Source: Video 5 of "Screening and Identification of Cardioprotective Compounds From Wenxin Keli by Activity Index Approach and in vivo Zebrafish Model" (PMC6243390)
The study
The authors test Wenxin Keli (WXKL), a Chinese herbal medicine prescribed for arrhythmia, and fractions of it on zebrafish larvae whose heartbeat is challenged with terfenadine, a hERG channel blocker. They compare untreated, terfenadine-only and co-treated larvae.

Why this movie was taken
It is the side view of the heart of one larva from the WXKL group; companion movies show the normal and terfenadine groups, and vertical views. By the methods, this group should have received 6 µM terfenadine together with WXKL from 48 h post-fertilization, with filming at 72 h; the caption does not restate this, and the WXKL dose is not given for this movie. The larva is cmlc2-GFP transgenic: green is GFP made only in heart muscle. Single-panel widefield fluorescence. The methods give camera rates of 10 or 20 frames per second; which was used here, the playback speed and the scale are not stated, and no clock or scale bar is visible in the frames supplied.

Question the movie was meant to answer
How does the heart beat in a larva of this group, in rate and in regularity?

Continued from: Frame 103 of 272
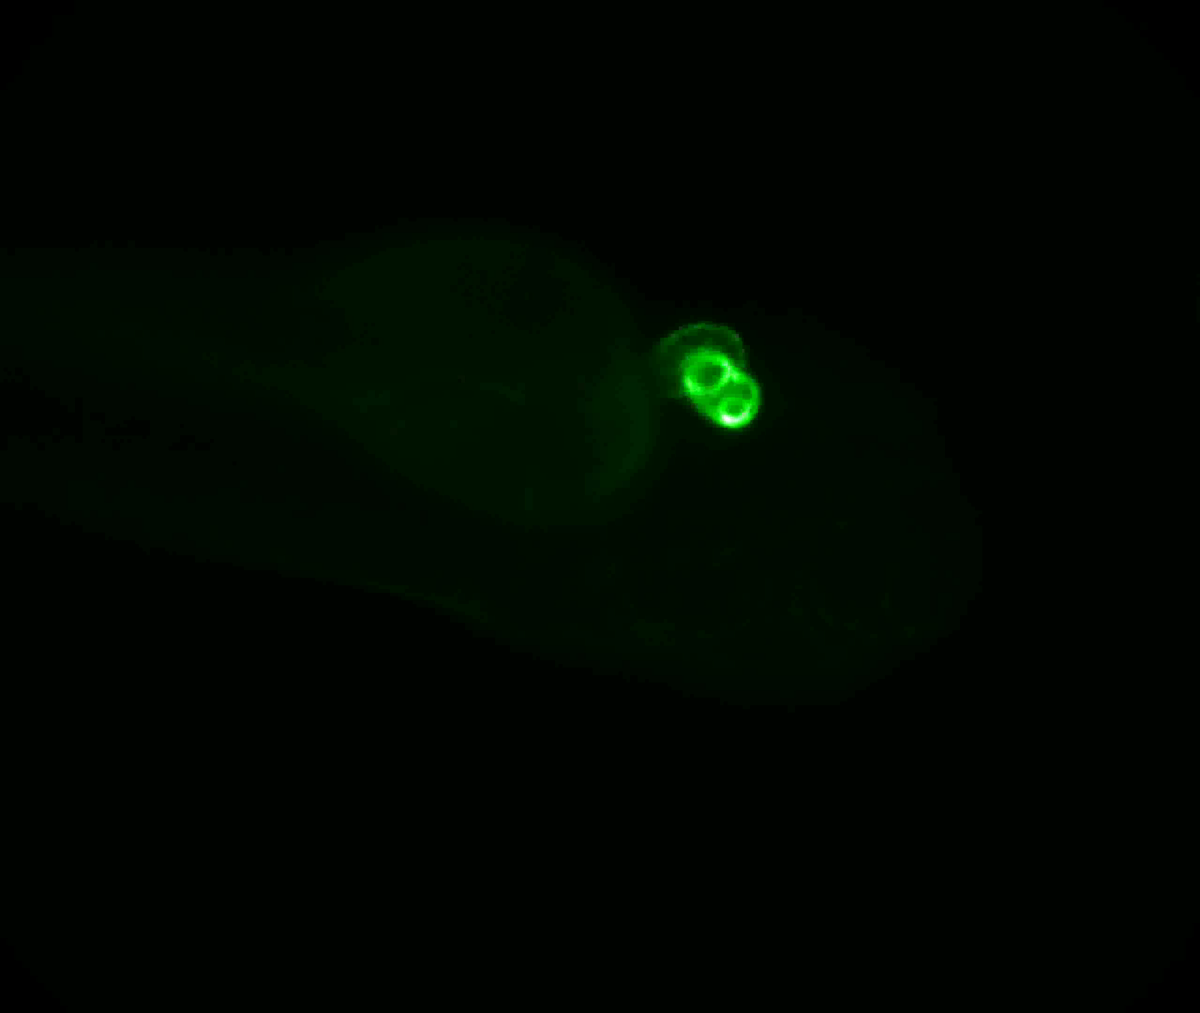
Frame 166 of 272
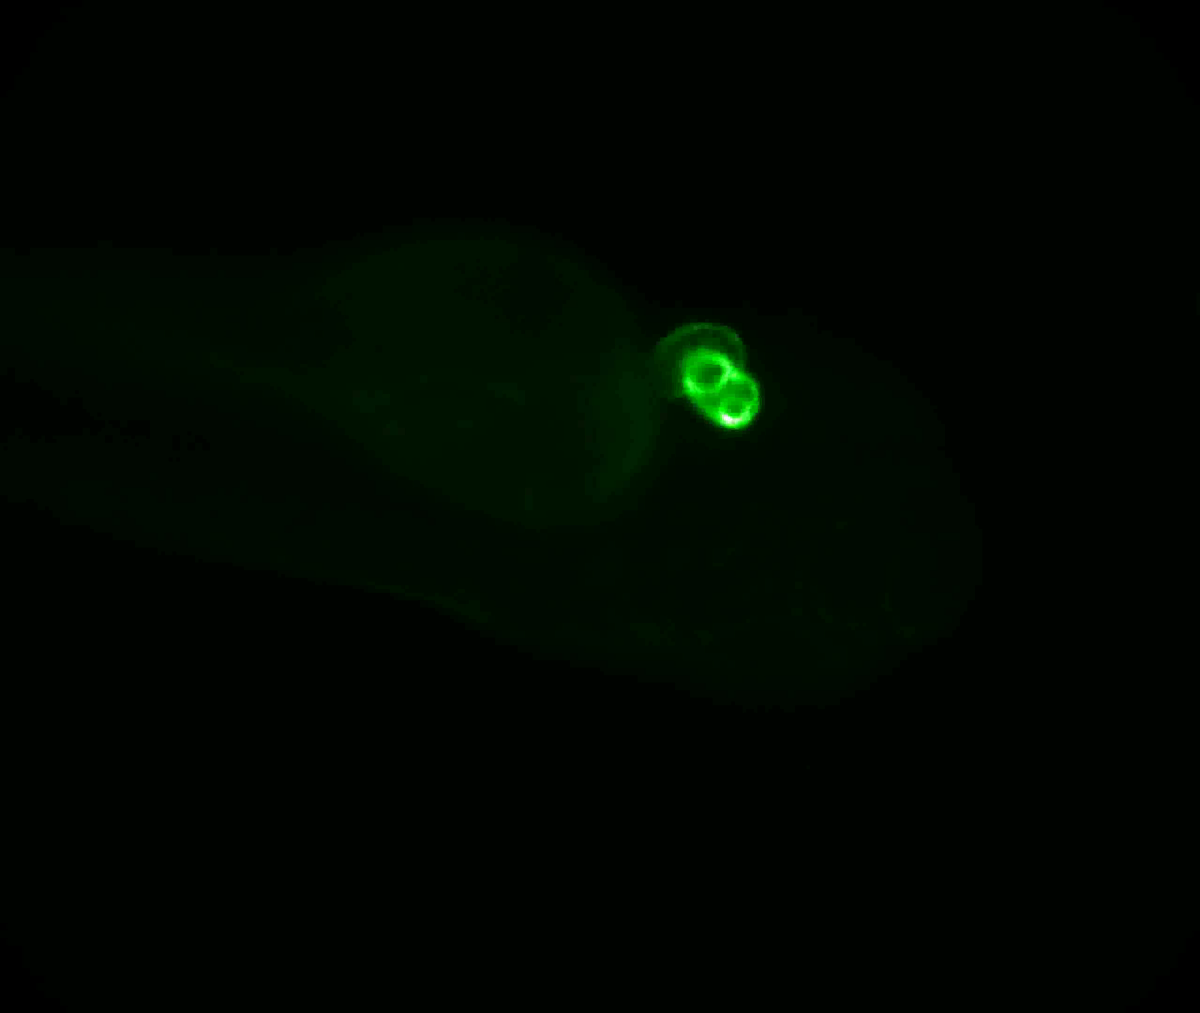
The heart keeps its conducted beat without obvious weakening or enlargement. The ventricle fills near 106, 128 and 147–150, is tightest near 114, 133–136 and 155, and rests between. In the last cycle the atrium is still wide at 147 while the ventricle begins to lengthen, then empties by 150 as the lumen broadens. The ventricle shortens by 153, concentrates its cmlc2-GFP and is most compact at 155, then relaxes to its frame-145 state by 166. The cycle again takes about 21 frames, so the ventricular rhythm is steady.

Between these fillings the atrium draws in again, around 117–119, at 139 and at 161. Its wall brightens each time, by about a sixth on average, and it is wide again within one or two camera images. Each comes a half-cycle after a main stroke, and each catches the ventricle just starting to loosen; no ventricular contraction follows.

An atrium beating every 10–11 frames with a ventricle answering alternate beats explains this well. Residual hERG block could do it by keeping the ventricle refractory to every second impulse. The half-cycle stroke is weaker than the main one, so passive pulling by the relaxing ventricle may contribute, and nothing here records excitation directly.

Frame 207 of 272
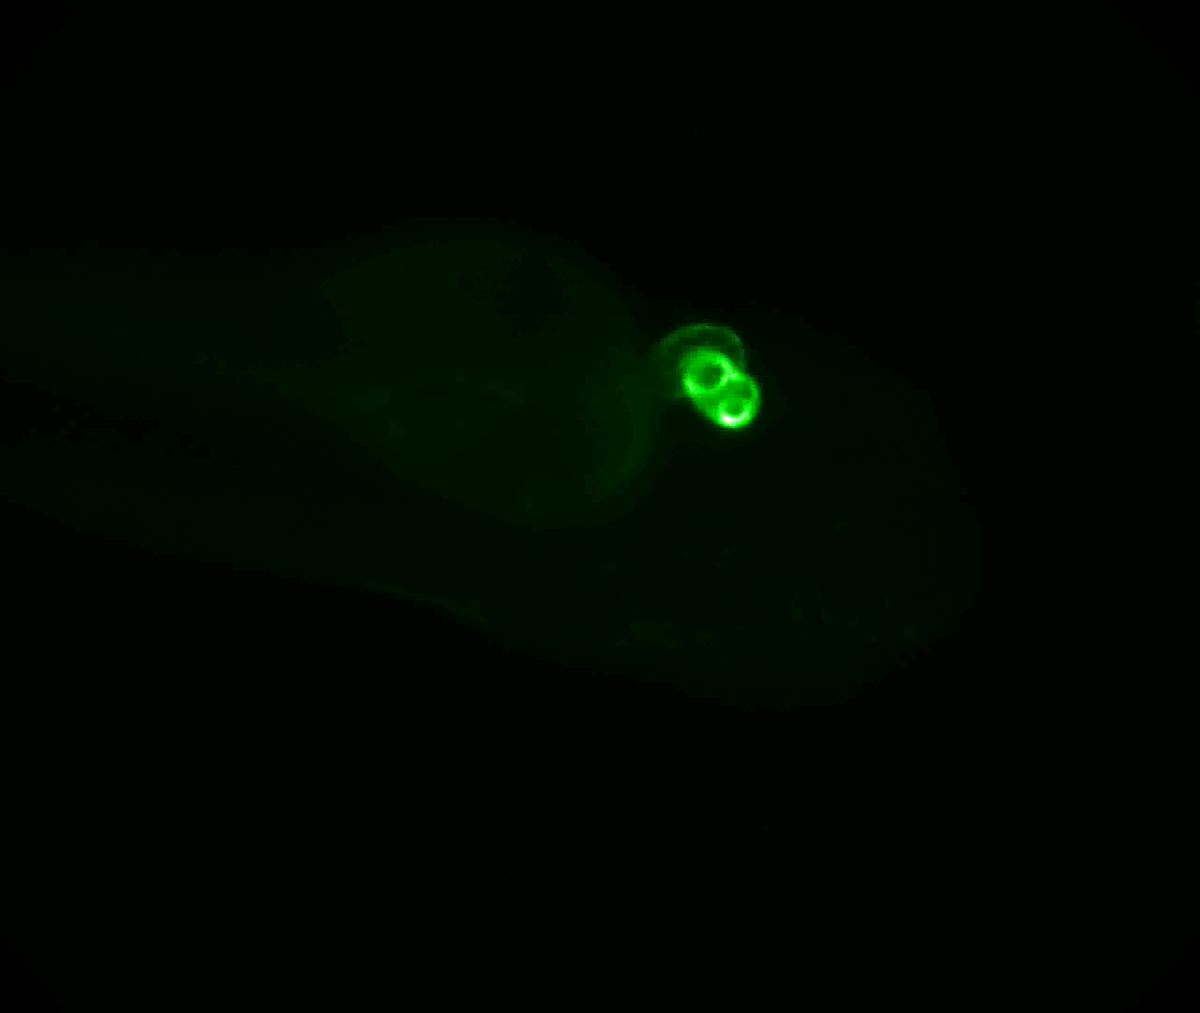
The ventricle goes on answering every second atrial stroke with an even rhythm. It fills at 169 and again at 191, when the atrium, wide at 189, has drawn in and the lumen is broad. It is tightest near 177, and again around 196–199 as the ring near its base almost closes, then relaxes to its frame-186 state by 207. The fillings still follow one another about every 21 frames. Chamber sizes and contraction look maintained, so there is no sign of progressive pump failure.

Halfway between filling strokes the atrium clearly draws in, at 180 and at 202. Its wall narrows from both ends and brightens by about a fifth to a third, returning to rest one image later, while the ventricle only loosens and does not contract again. These repeat the half-cycle events of earlier beats and strengthen the two-to-one reading: a regular atrium, with the ventricle probably still refractory when alternate impulses reach it.

A slow, regular ventricle driven this way is what residual hERG block would be expected to give. The movie shows only muscle movement, so the block itself, and any part WXKL plays in it, remain inferred.

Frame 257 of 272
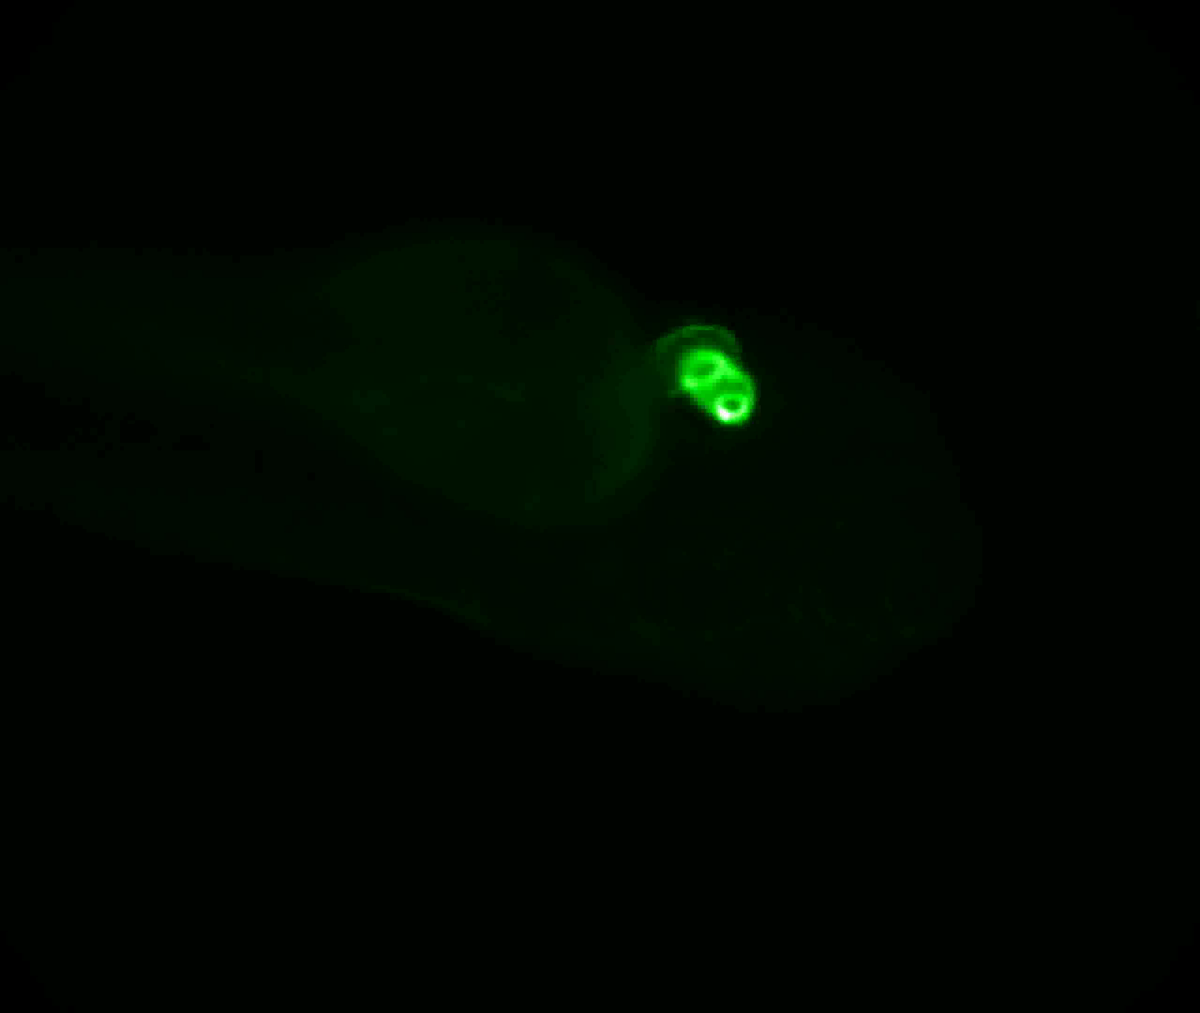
The ventricle still answers alternate atrial strokes, and its rhythm stays steady. It fills near 210, 232 and 251–254, and is tightest near 218 and 238–240. After the latter it loosens through 249, fills as the atrium draws in by 254, and has shortened again by 257, as it had at 235–236. That is again about 21 frames per cycle. Chamber size and contraction look maintained; the difference from frame 207 is phase.

Around 221 and again at 243–244 the atrium narrows clearly and its wall brightens, by about a quarter at the second. It is wide again by the next image or two, while the ventricle loosens but does not contract. Coming half a cycle from the filling strokes, these match the events near 12, 34, 75, 97, 139, 161, 180 and 202, so two-to-one conduction is now the best explanation. Under residual hERG block, prolonged repolarization could leave the ventricle refractory to alternate atrial beats. The relaxing ventricle could add some passive pull on the atrium, so block is inferred from movement and not proven, and no benefit from WXKL follows from this larva alone.

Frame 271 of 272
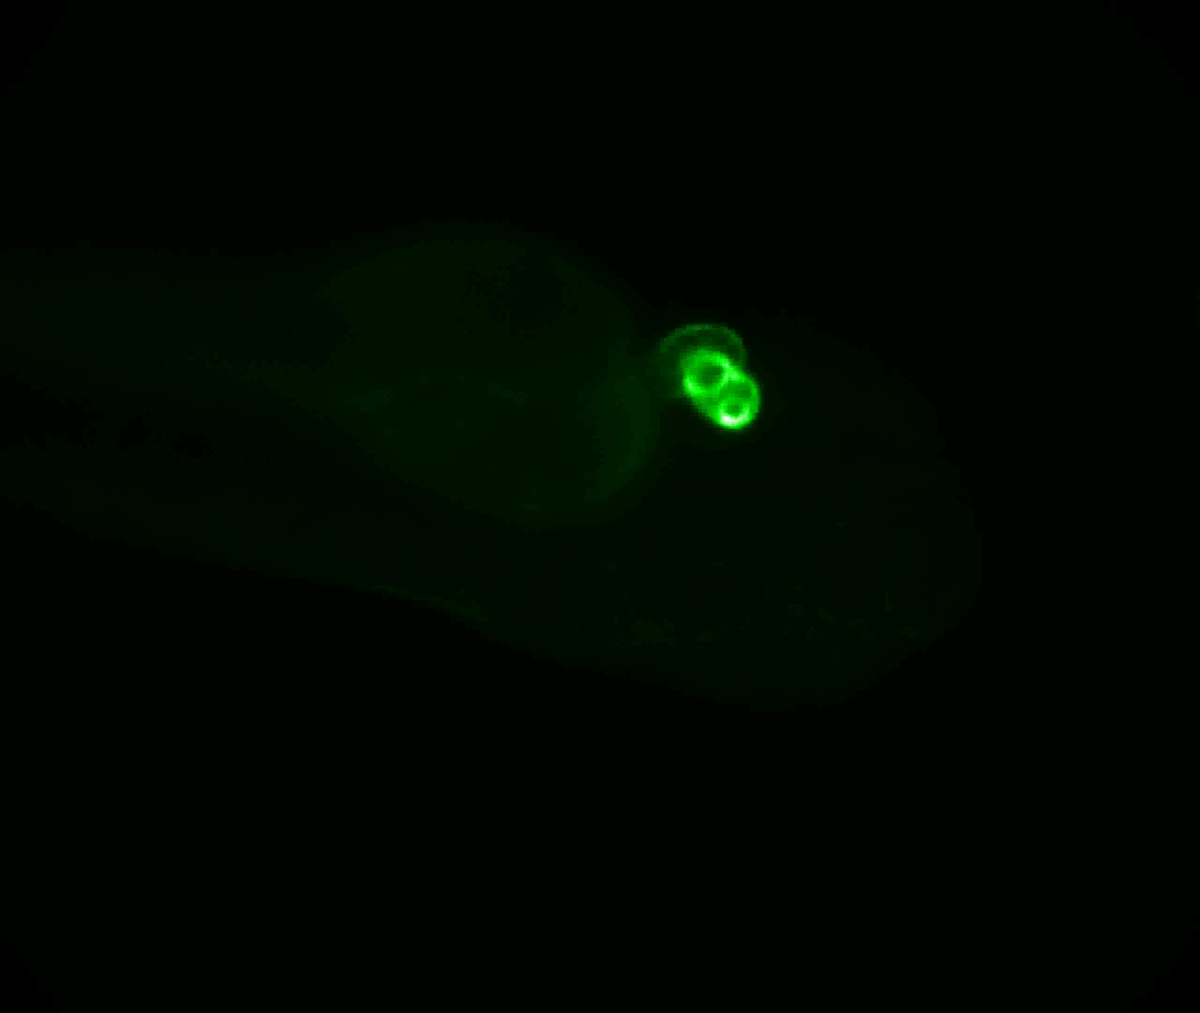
The ventricle completes its answer to the last main atrial stroke and is resting, refilling slowly, as the movie ends. It is tightest near 260–262, with its cmlc2-GFP concentrated and the ring near its base almost closed and pulled away from the atrium. It then lengthens as the ring reopens by 271. Peak contraction and relaxation each come about 21 frames after their counterparts near 240 and 249, so the ventricular beats are regular and similarly strong to the end.

Around 265–266 the atrial arc softens, narrows slightly and brightens, then is wide and sharp by 268–269, half a cycle after its stroke near 254. An event at this phase has followed every main stroke, which fits an atrial beat the ventricle does not answer better than chance flicker; some passive drawing-in by the relaxing ventricle could add to it. The ventricle is most likely slow but regular, in two-to-one block, as residual hERG inhibition could produce. At 10 camera images per second it would beat near 79 times a minute under an atrium near 157. Movement alone cannot prove the block, and one larva cannot show whether WXKL rescued anything.

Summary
The larval heart alternates its chambers: the thin-walled atrium contracts into the lengthening ventricle, which then tightens, ejects and relaxes while the atrium refills. cmlc2-GFP shows only muscle; blood flow is inferred. The ventricle fills 13 times, near frames 2, 23, 43, 64, 86, 107, 128, 149, 170, 191, 211, 232 and 253. Spacing stays about 20–22 frames with none missing. The ventricle answers each main stroke at once, is tightest about 7–9 frames after filling, loosens by mid-cycle and rests until the next. Views at 18, 61, 207 and 271 show this resting ventricle and look almost alike, so neither enlargement nor weakening is apparent. Half a cycle after every main stroke (near 12, 34, 54, 75, 97, 118, 139, 161, 180, 202, 221, 243 and 265) the atrium draws in again, more weakly, and the ventricle does not contract.

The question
Largely answered for this larva. Regularity: the ventricle repeats a cycle of about 21 frames with no pause or early beat; its jitter is within the camera's sampling. Conduction: the atrium most likely beats twice per ventricular beat, a regular two-to-one block. Rate: camera images are each held for two or three video frames, so a ventricular cycle spans about 7.6 images and an atrial one about 3.8. At 10 images per second that is about 79 ventricular and 157 atrial beats per minute. At 20 the figures double, giving an implausible atrium when normal larvae at 72 h run at 171 ± 6 (PMC13262856). The companion movies repeat images at the same pace. Assuming the same camera rate, the untreated larva in side view beats one-to-one at about 156. The terfenadine larva's ventricle beats about 25 times a minute, once per three unevenly spaced atrial strokes. This heart therefore lies between them: atrial rate like the untreated one, ventricle half as fast but regular. With one larva per group in side view and the WXKL dose not given, rescue cannot be judged.

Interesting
First, the atrium's half-cycle stroke recurs in all 13 cycles. It is probably a non-conducted atrial beat reaching a refractory ventricle; passive drawing-in by the relaxing ventricle may add to it. The atrial period matches that of the untreated larva, and in the vertical view of a WXKL larva the atrium contracts plainly about every 12 frames while the ventricle follows alternate strokes. Confidence is high that the event recurs, fairly high for two-to-one block. Simultaneous atrial and ventricular voltage or calcium imaging would decide.

Second, the ventricle is tightest about three camera images after filling, against about two in the untreated larva, and has barely begun to loosen when the next atrial stroke comes. Prolonged repolarization from residual hERG block could extend contraction and explain the missed beat, but a slower ventricle may also contract for longer. Confidence is moderate for the timing, low for the cause. Optical action potentials in untreated, terfenadine-only and co-treated siblings at matched pacing rates would test it.

Third, the muscle ring near the ventricular base shifts toward the atrium during filling, nearly closes during contraction, then reopens. It may be a contractile collar helping limit backflow, or a projected fold of wall. Confidence is moderate for the movement, low for function. Fast light-sheet imaging with labelled endocardium and blood cells would distinguish them.

